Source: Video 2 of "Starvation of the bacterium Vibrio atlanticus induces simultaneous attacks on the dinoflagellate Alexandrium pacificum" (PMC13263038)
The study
The authors mix the bacterium Vibrio atlanticus LGP32 with the bloom-forming dinoflagellate alga Alexandrium pacificum ACT03 in enriched natural seawater, and test how the two interact and which bacterial growth conditions and genes matter.

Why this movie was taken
It is part of the basic description of the co-culture, at about one picture per second. Wild-type bacteria carrying a GFP plasmid (small, green; FITC channel) were grown in Zobell medium before mixing; the matching still figure uses a 60 h culture, but the age is not stated for this video. Living algae are the large red cells (chloroplast fluorescence; DsRed channel). The algal strain is not axenic, so untagged bacteria may be present but unseen. Single-panel merged epifluorescence view; the two channels were taken one after the other, about 0.9 s apart. The printed clock (apparently min:s) runs from -09:21 to -07:53, about 88 s; what its zero means is not stated. The scale bar label is blurred, probably 10 µm.

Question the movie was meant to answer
Where are the bacteria relative to the algal cells from second to second, and does the appearance of either change?

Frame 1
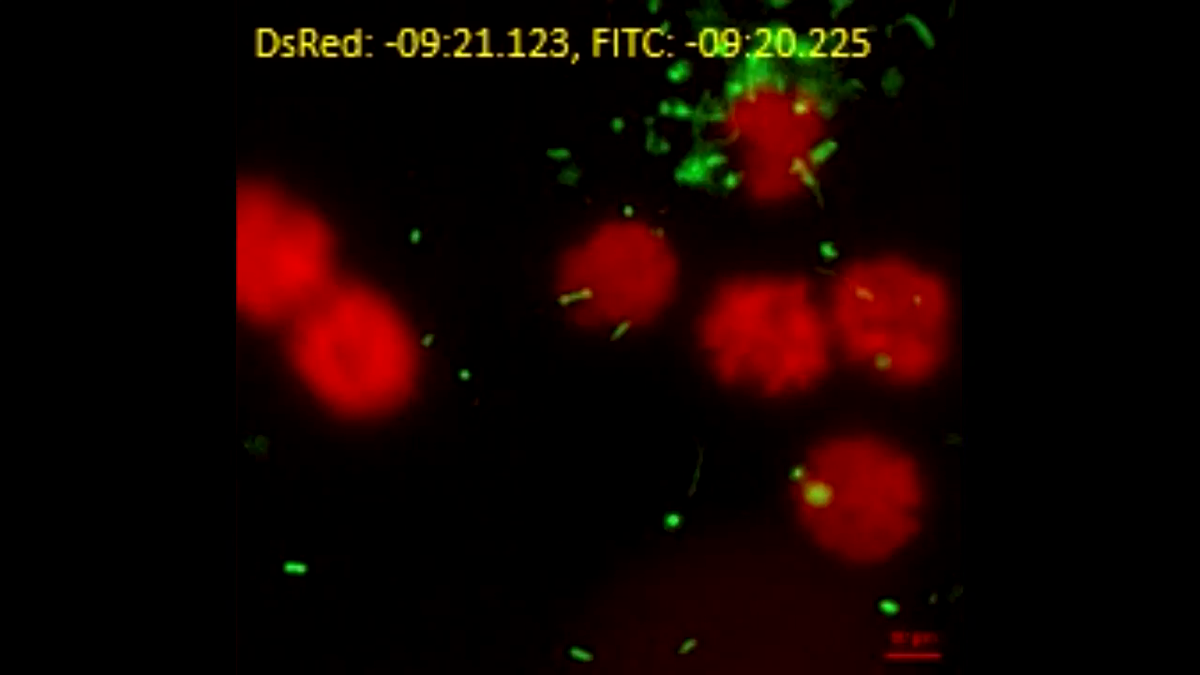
*Vibrio atlanticus* LGP32 is a small rod, and vibrios typically swim with a polar flagellum. *Alexandrium pacificum* is a photosynthetic dinoflagellate with cellulose armour plates and two flagella of its own. Living algae generally leak organic matter, creating a nutrient-rich surrounding layer, the phycosphere, that can draw chemotactic bacteria; dying algae release more. GFP reports the tagged bacteria and chlorophyll the chloroplasts, so the algal wall, flagella and any untagged bacteria are unseen. The movie asks whether bacteria gather on particular algae, how long they stay, and whether either partner changes.

The bacteria are already very unevenly distributed. A dense cluster borders one side of a single alga, whose chloroplast signal is smaller and more wedge-shaped than the rounded signals of its neighbours, roughly 20 µm across if the bar is 10 µm. That alga may be damaged, or simply tilted or at another depth. The other six distinct algae have few or no bacteria, and scattered single cells lie in the open water between them. Two algae touch, perhaps as a chain or a recently divided pair. Bacteria overlapping chloroplasts could lie above, below or against the cell, so one frame cannot establish attachment or entry, nor whether the crowd caused the odd shape or followed it.

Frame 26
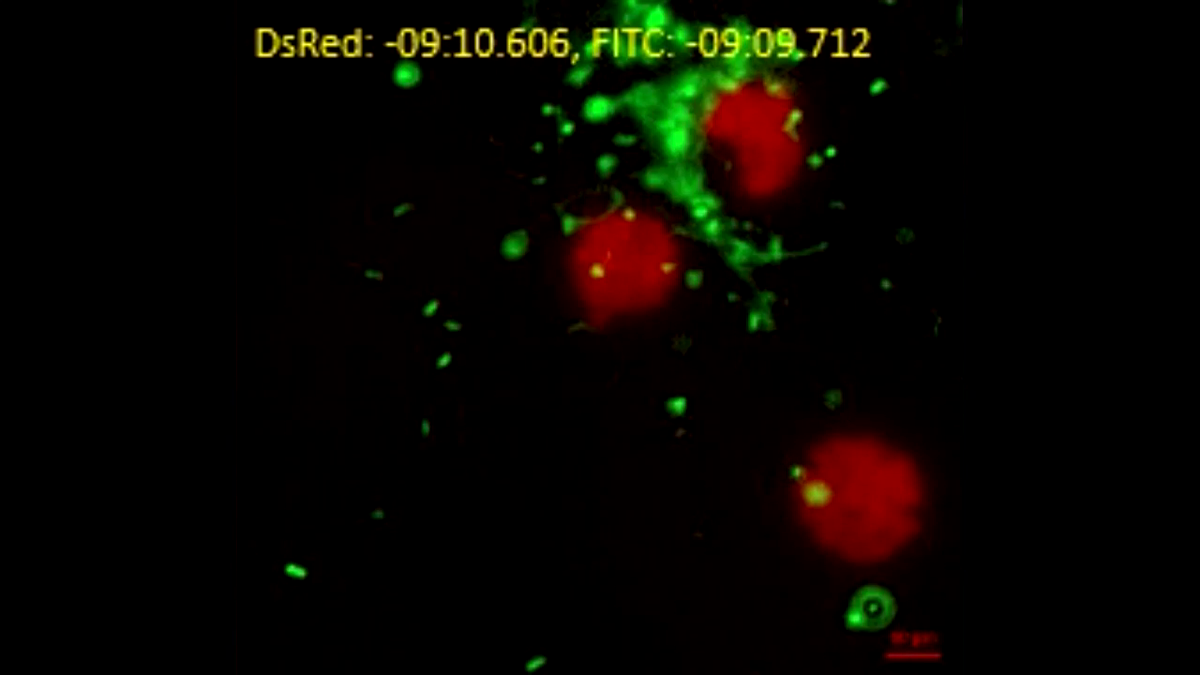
The bacteria gather into a crowd around the wedge-shaped alga that roughly doubles within about ten seconds, far too fast for division. Its edge now reaches as a band into the gap beside the neighbouring alga, which has a few bacteria over or against it. Swimming up a gradient of leaked organic matter is the likely cause, though drift, or stirring by passing algae, could also bring cells in. Curved streaks in the crowd fit bacteria moving during the exposure.

The algae differ in behaviour: four, including the touching pair, have left and others crossed the field briefly, probably swimming, whereas three stay nearly in place. The crowd is thus building around algae that remain, but the third is also still and draws no crowd, so immobility alone is not enough. Its two bright spots keep their positions, suggesting adhesion.

The wedge-shaped alga keeps the indented, two-lobed chloroplast outline it had at the start, with the notch facing the bacteria, so nothing shows retraction. Its chlorophyll signal has brightened by almost a tenth while its two stationary neighbours have not changed, a hint of altered fluorescence yield that is still too small to rely on.

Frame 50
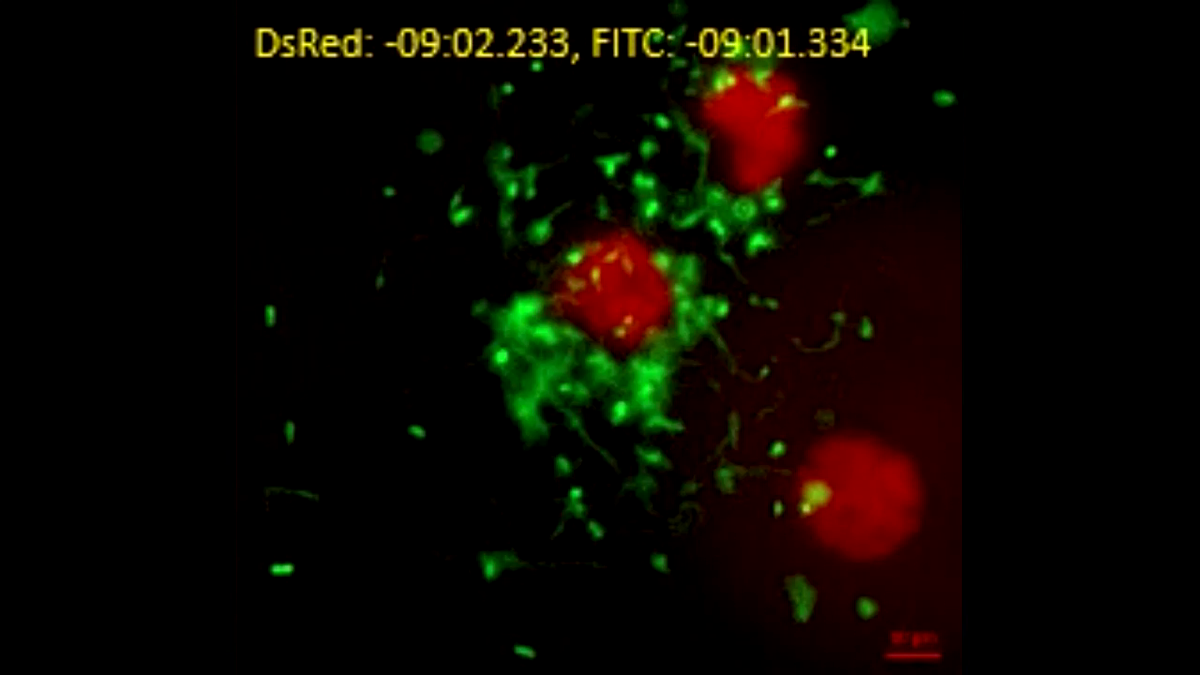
The bacteria shift their crowd from the wedge-shaped alga to its neighbour within about eight seconds, so most are swimming and recruitable, not glued into a fixed layer. They first fill the gap between the two algae, then spread around the neighbour and mass on its far side, while a smaller group stays by the wedge-shaped alga. The crowd's centre moves at roughly 3-4 µm/s, far below the speed of a single swimming vibrio (about 55 µm/s in *V. vulnificus*, PMC10653909), as expected for a population biasing its turns rather than swimming straight. An isolated rod away from the crowd barely shifts, which argues against flow sweeping the whole field, unless it is stuck to the glass. Probably the neighbour began releasing more attractant, or the first source weakened, though neither is measured.

The neighbour's chloroplast signal loses its pointed extension and becomes more angular after bacteria reach it, without shrinking, which could mean early injury or just turning. Rods now overlap it, but entry is unproven. The wedge-shaped alga's chlorophyll signal is still brightening although its crowd is leaving.

On the third alga the small bright spot has left its place, so only the larger one is a lasting feature.

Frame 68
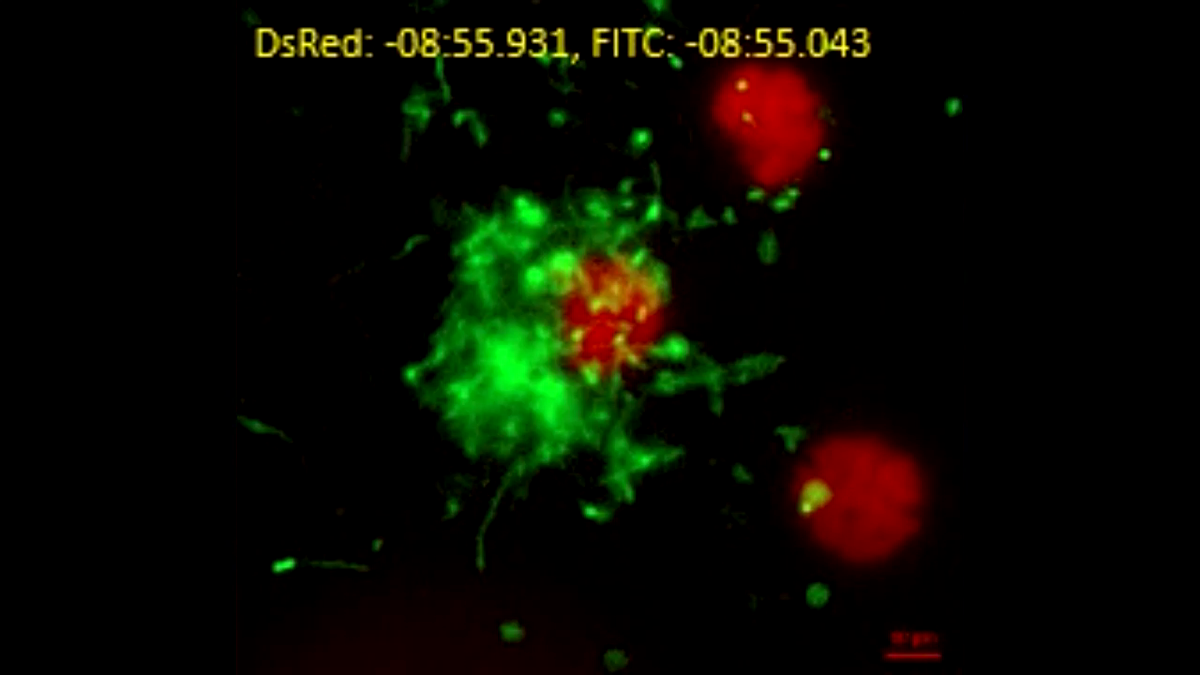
The bacteria now converge almost entirely on the middle alga, and within about six seconds they leave the formerly favoured wedge-shaped alga with only a few cells. They first close a loose ring around their new target, then in the last two seconds pack into a dense mass on its far side. GFP around the middle alga about doubles, a larger gain than the other alga loses, so swimmers are also arriving from out of focus or outside the field. The brighter GFP in the mass most likely reflects cells overlapping in depth, since new expression would be too slow. The lopsided mass suggests attractant escaping from one side of the alga, though a drifting plume could do the same. The third alga keeps its fixed spot and still draws no crowd, so the attraction remains selective.

More rods overlap the middle alga's chloroplasts, in a new arrangement each time, so most are still moving rather than attached. Their GFP gives the patchy look: chlorophyll is not weaker beneath them, and the chloroplast area has not contracted. Instead the signal begins to brighten after the swarm's arrival, while the third alga's stays constant.

The wedge-shaped alga's outline has become rounder and its notch has gone, which favours turning.

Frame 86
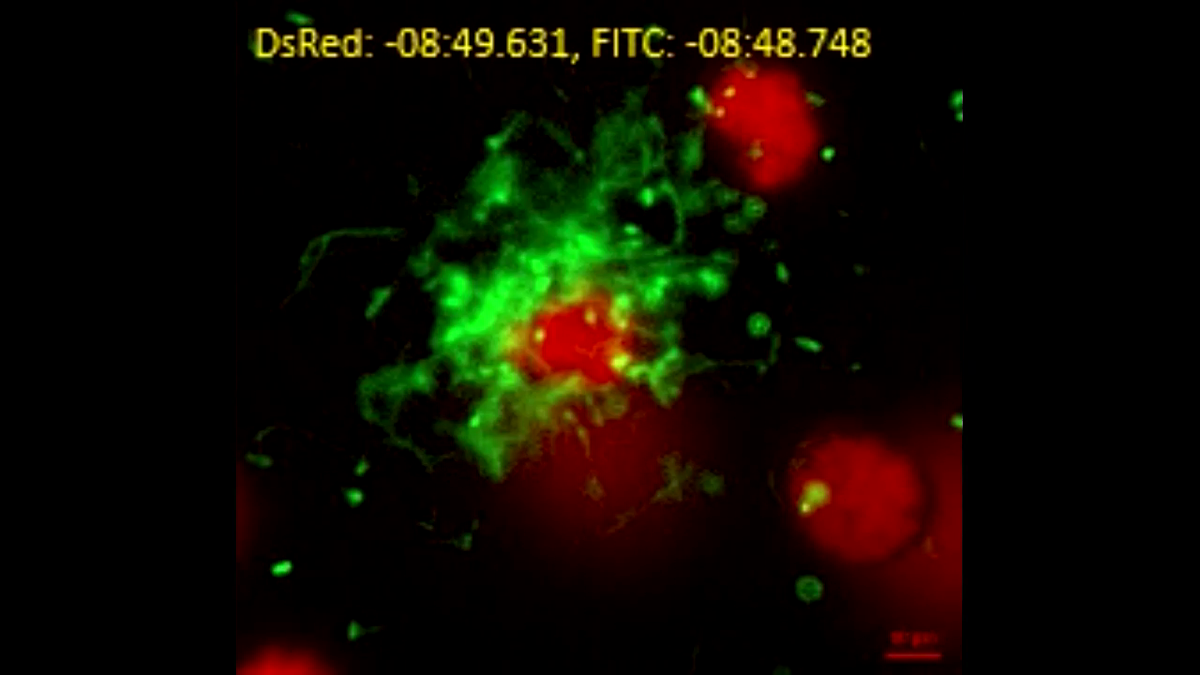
The bacteria stay gathered around the middle alga but keep rearranging, so this is a swarm of swimmers rather than a settled coat. Over about six seconds the far-side mass breaks up, and the crowd closes around more of the alga. It then shifts mainly toward the wedge-shaped alga, with loose, looping streaks at its edge that fit cells swimming out and back.

The alga itself is displaced away from the wedge-shaped one in two steps of roughly 4-5 µm. The first precedes any visitor; the second coincides with an out-of-focus alga appearing beside it. That visitor's flow may therefore explain the second step but not the first, for which weak swimming by the alga itself, drift or pushing by the bacteria are possible. The third alga, its fixed spot and an isolated rod hardly move, so the displacement is local. The crowd staying with the displaced alga supports a source there.

The middle alga's chlorophyll signal is by now clearly brighter than before the swarm, not smaller, and a fainter lobe is starting to project from its crowded side. An injury response in the chloroplasts is possible, and turning could contribute to the new outline. Neither entry nor lysis is shown.

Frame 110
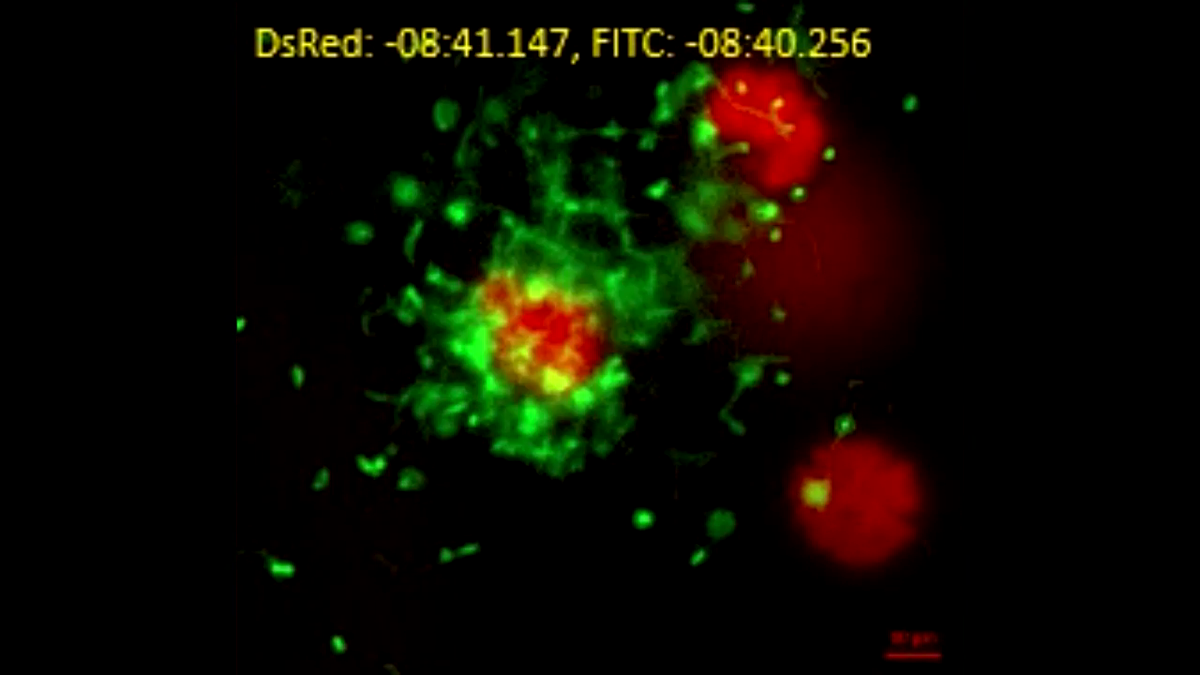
The bacteria keep the middle alga as their main target but close in on it, with a tighter crowd at its surface and more single cells loose in the surrounding water. A dense cap builds on the side toward the wedge-shaped alga, lasts a few seconds, then breaks up within about two seconds. Attached cells would not disperse so fast; a brief local pulse of attractant is a plausible cause, but unproven. Some cells spread back toward the wedge-shaped alga, forming a small group beside it, so it probably still attracts a little.

The middle alga drifts roughly 7 µm further away from the wedge-shaped one and its crowd moves with it, which again places the source at this cell. Rods overlap more of its chloroplasts in changing patterns, which suggests moving bacteria above or below the cell rather than entry. Its chloroplast signal keeps about the same size but goes on brightening, and the side lobe is now distinct. The uncrowded third alga does not brighten. Swarmed algae may therefore be responding in chlorophyll fluorescence yield; damage to photosynthesis could do this, but it is not measured.

Blurred algae pass the third alga without drawing a crowd, and its fixed spot remains.

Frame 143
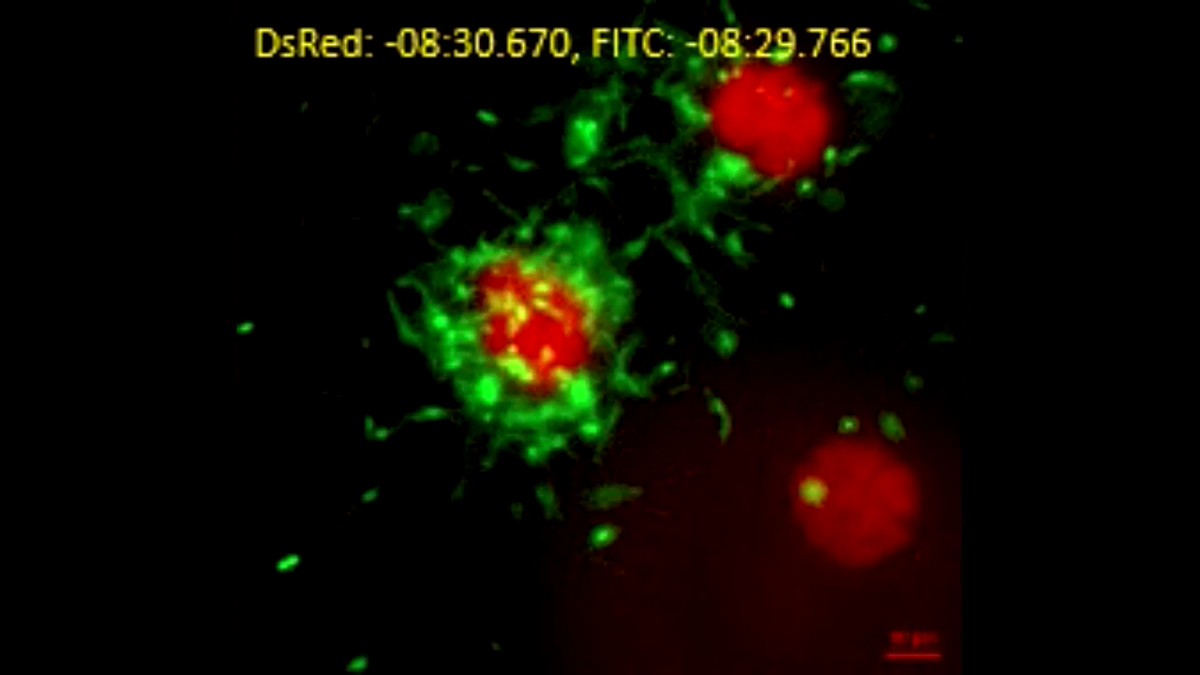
The bacteria keep a ring around the middle alga, thinner than before, and a smaller group beside the wedge-shaped one, with streaked cells linking them. The ring is repeatedly remade. The crowd first bulges to the far side, closes around the alga, then stretches into a broad bridge toward the wedge-shaped alga as blurred algae pass close by. About two seconds later those visitors have gone, the bridge has shrunk and the ring is compact again. Their flow probably helped displace the bacteria, but such rapid re-gathering fits chemotactic swimmers and a source that persists at the middle alga. The group at the wedge-shaped alga swelled only while the bridge lasted, so spillover explains it as well as renewed attraction does.

When bacteria cleared from its side, the middle alga's lobe stood out clearly. Chlorophyll emission is as strong under overlapping bacteria as between them, so the mottled look comes from GFP on top, not from lost or hidden chloroplasts. Both crowded algae are now about 40% brighter in chlorophyll than at the start, without shrinking, while entry and lysis remain unsupported.

The third alga keeps its fixed spot, its original brightness and a bacterium near its edge, but still gathers no crowd.

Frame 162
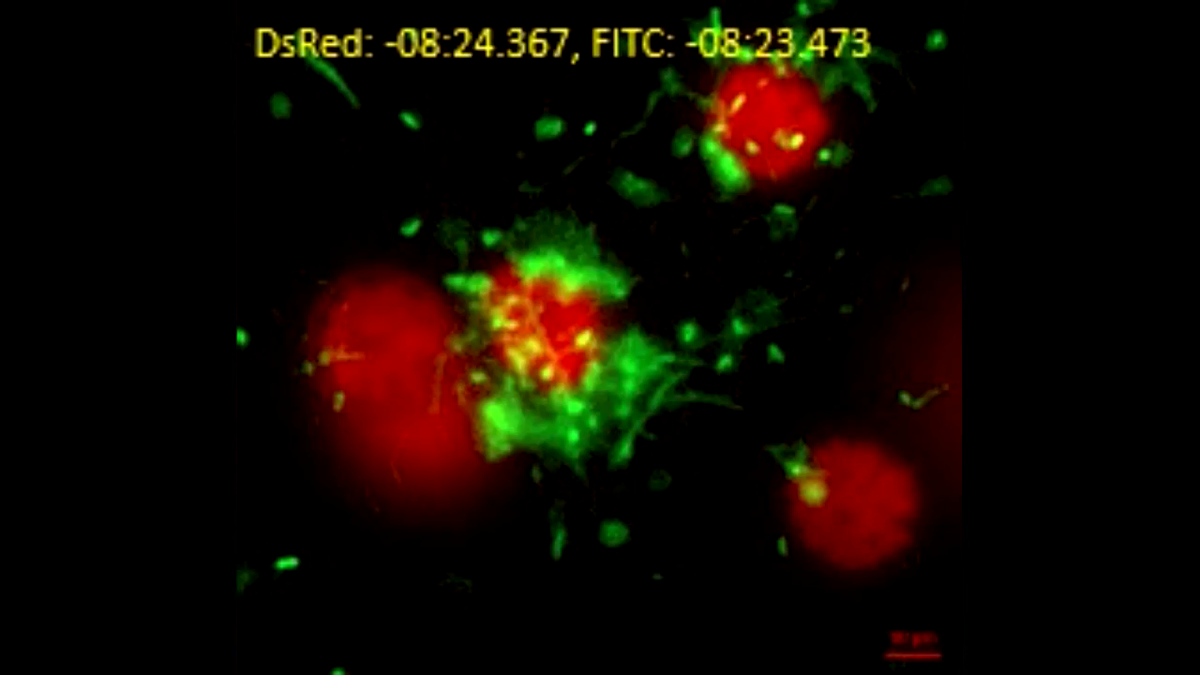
The bacteria keep the middle alga as their main target, but their ring opens into two masses: a cap facing the wedge-shaped alga and a larger, streaky group on the opposite side. The crowd stayed continuous until the last two seconds, then split as a large, blurred alga arrived against it. That visitor's flagellar flow or bulk probably pushed bacteria aside, though a shifting attractant plume could contribute. The visitor itself has few bacteria over it.

The bridge to the wedge-shaped alga has dissolved, yet a compact group remains at that alga's side and more rods overlap its chloroplasts in changing positions. This favours some renewed local attraction over simple spillover. A few bacteria also gather by the third alga's fixed spot, too few and too briefly to call recruitment.

Another alga passed across the isolated rod, which stayed in place before and after. The rod is therefore probably stuck to the glass, and overlap alone does not show attachment or entry. The middle alga's mottling still changes with its bacterial cover, so injury remains undemonstrated.

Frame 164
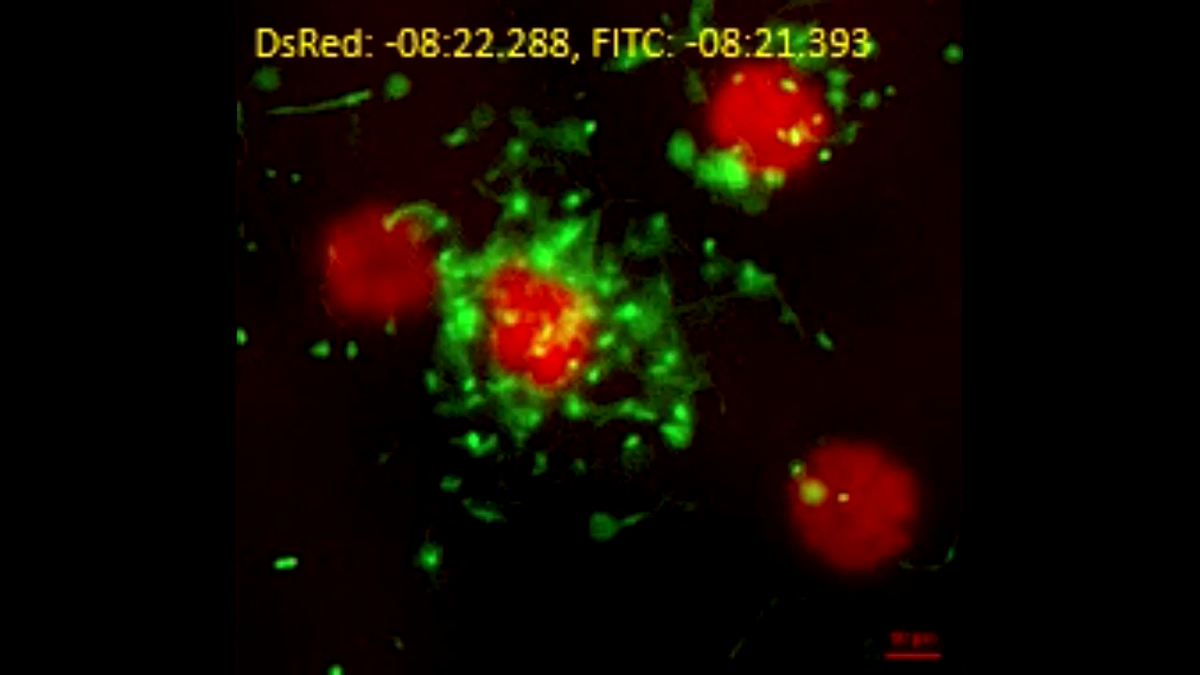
The bacteria re-encircle the middle alga within about two seconds, but as a looser, wider halo rather than a tight ring. The two masses break into many separate cells and small clumps, and bacteria fill the side where the blurred visitor had been. Only a smaller, rounder blurred alga now sits there, either the visitor swimming off or a different one. This quick closing supports temporary displacement around a source that persists. The looseness could come from stirring that smeared the attractant, or from weaker release; two seconds cannot separate these.

The wedge-shaped alga keeps its compact bacterial group, slightly shifted along the cell's edge, so it still attracts independently. One overlapping spot stays nearly in place there, a candidate for longer contact. By the third alga, the small gathering has mostly dispersed and the fixed spot remains, confirming that no recruitment followed.

The middle alga's chloroplasts look more continuous where cover has thinned, again without evidence of injury or entry.

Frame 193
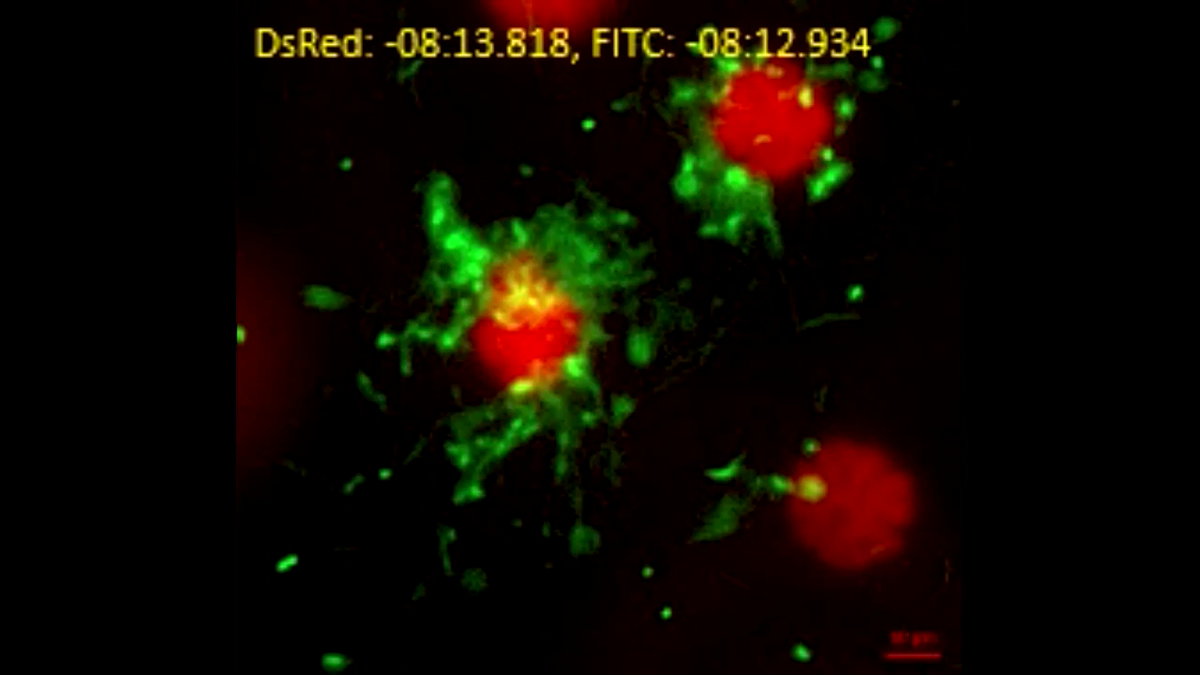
The bacteria close back onto the middle alga within about two seconds of the halo stage, so that looseness was probably brief stirring rather than weaker attractant release. They keep a dense crowd there for several seconds, which swells on the side away from the departed visitor, then pull out into arms and streaky strands in the last two seconds. Blurred algae reappear at the field edge then, so flow could be stretching the crowd, though spontaneous swimming or an uneven attractant plume would also fit.

The wedge-shaped alga recruits more bacteria: its compact group becomes a broad, loose mass, briefly almost joined to the main crowd, with cells on its other flank too. Its candidate long-contact spot vanished within two seconds, so it was not lasting attachment. A single bacterium just off its edge has instead held its place for more than 40 seconds; because it did not follow the alga's small shifts, it is more likely stuck to the glass.

The middle alga's chlorophyll is about 60% brighter than at the start, equally so under the overlapping bacteria and where they have cleared. The mottling is therefore GFP overlay, and the brightening a change in the alga. The third alga has not brightened and keeps its fixed spot; the few bacteria now beside it are not yet a crowd.

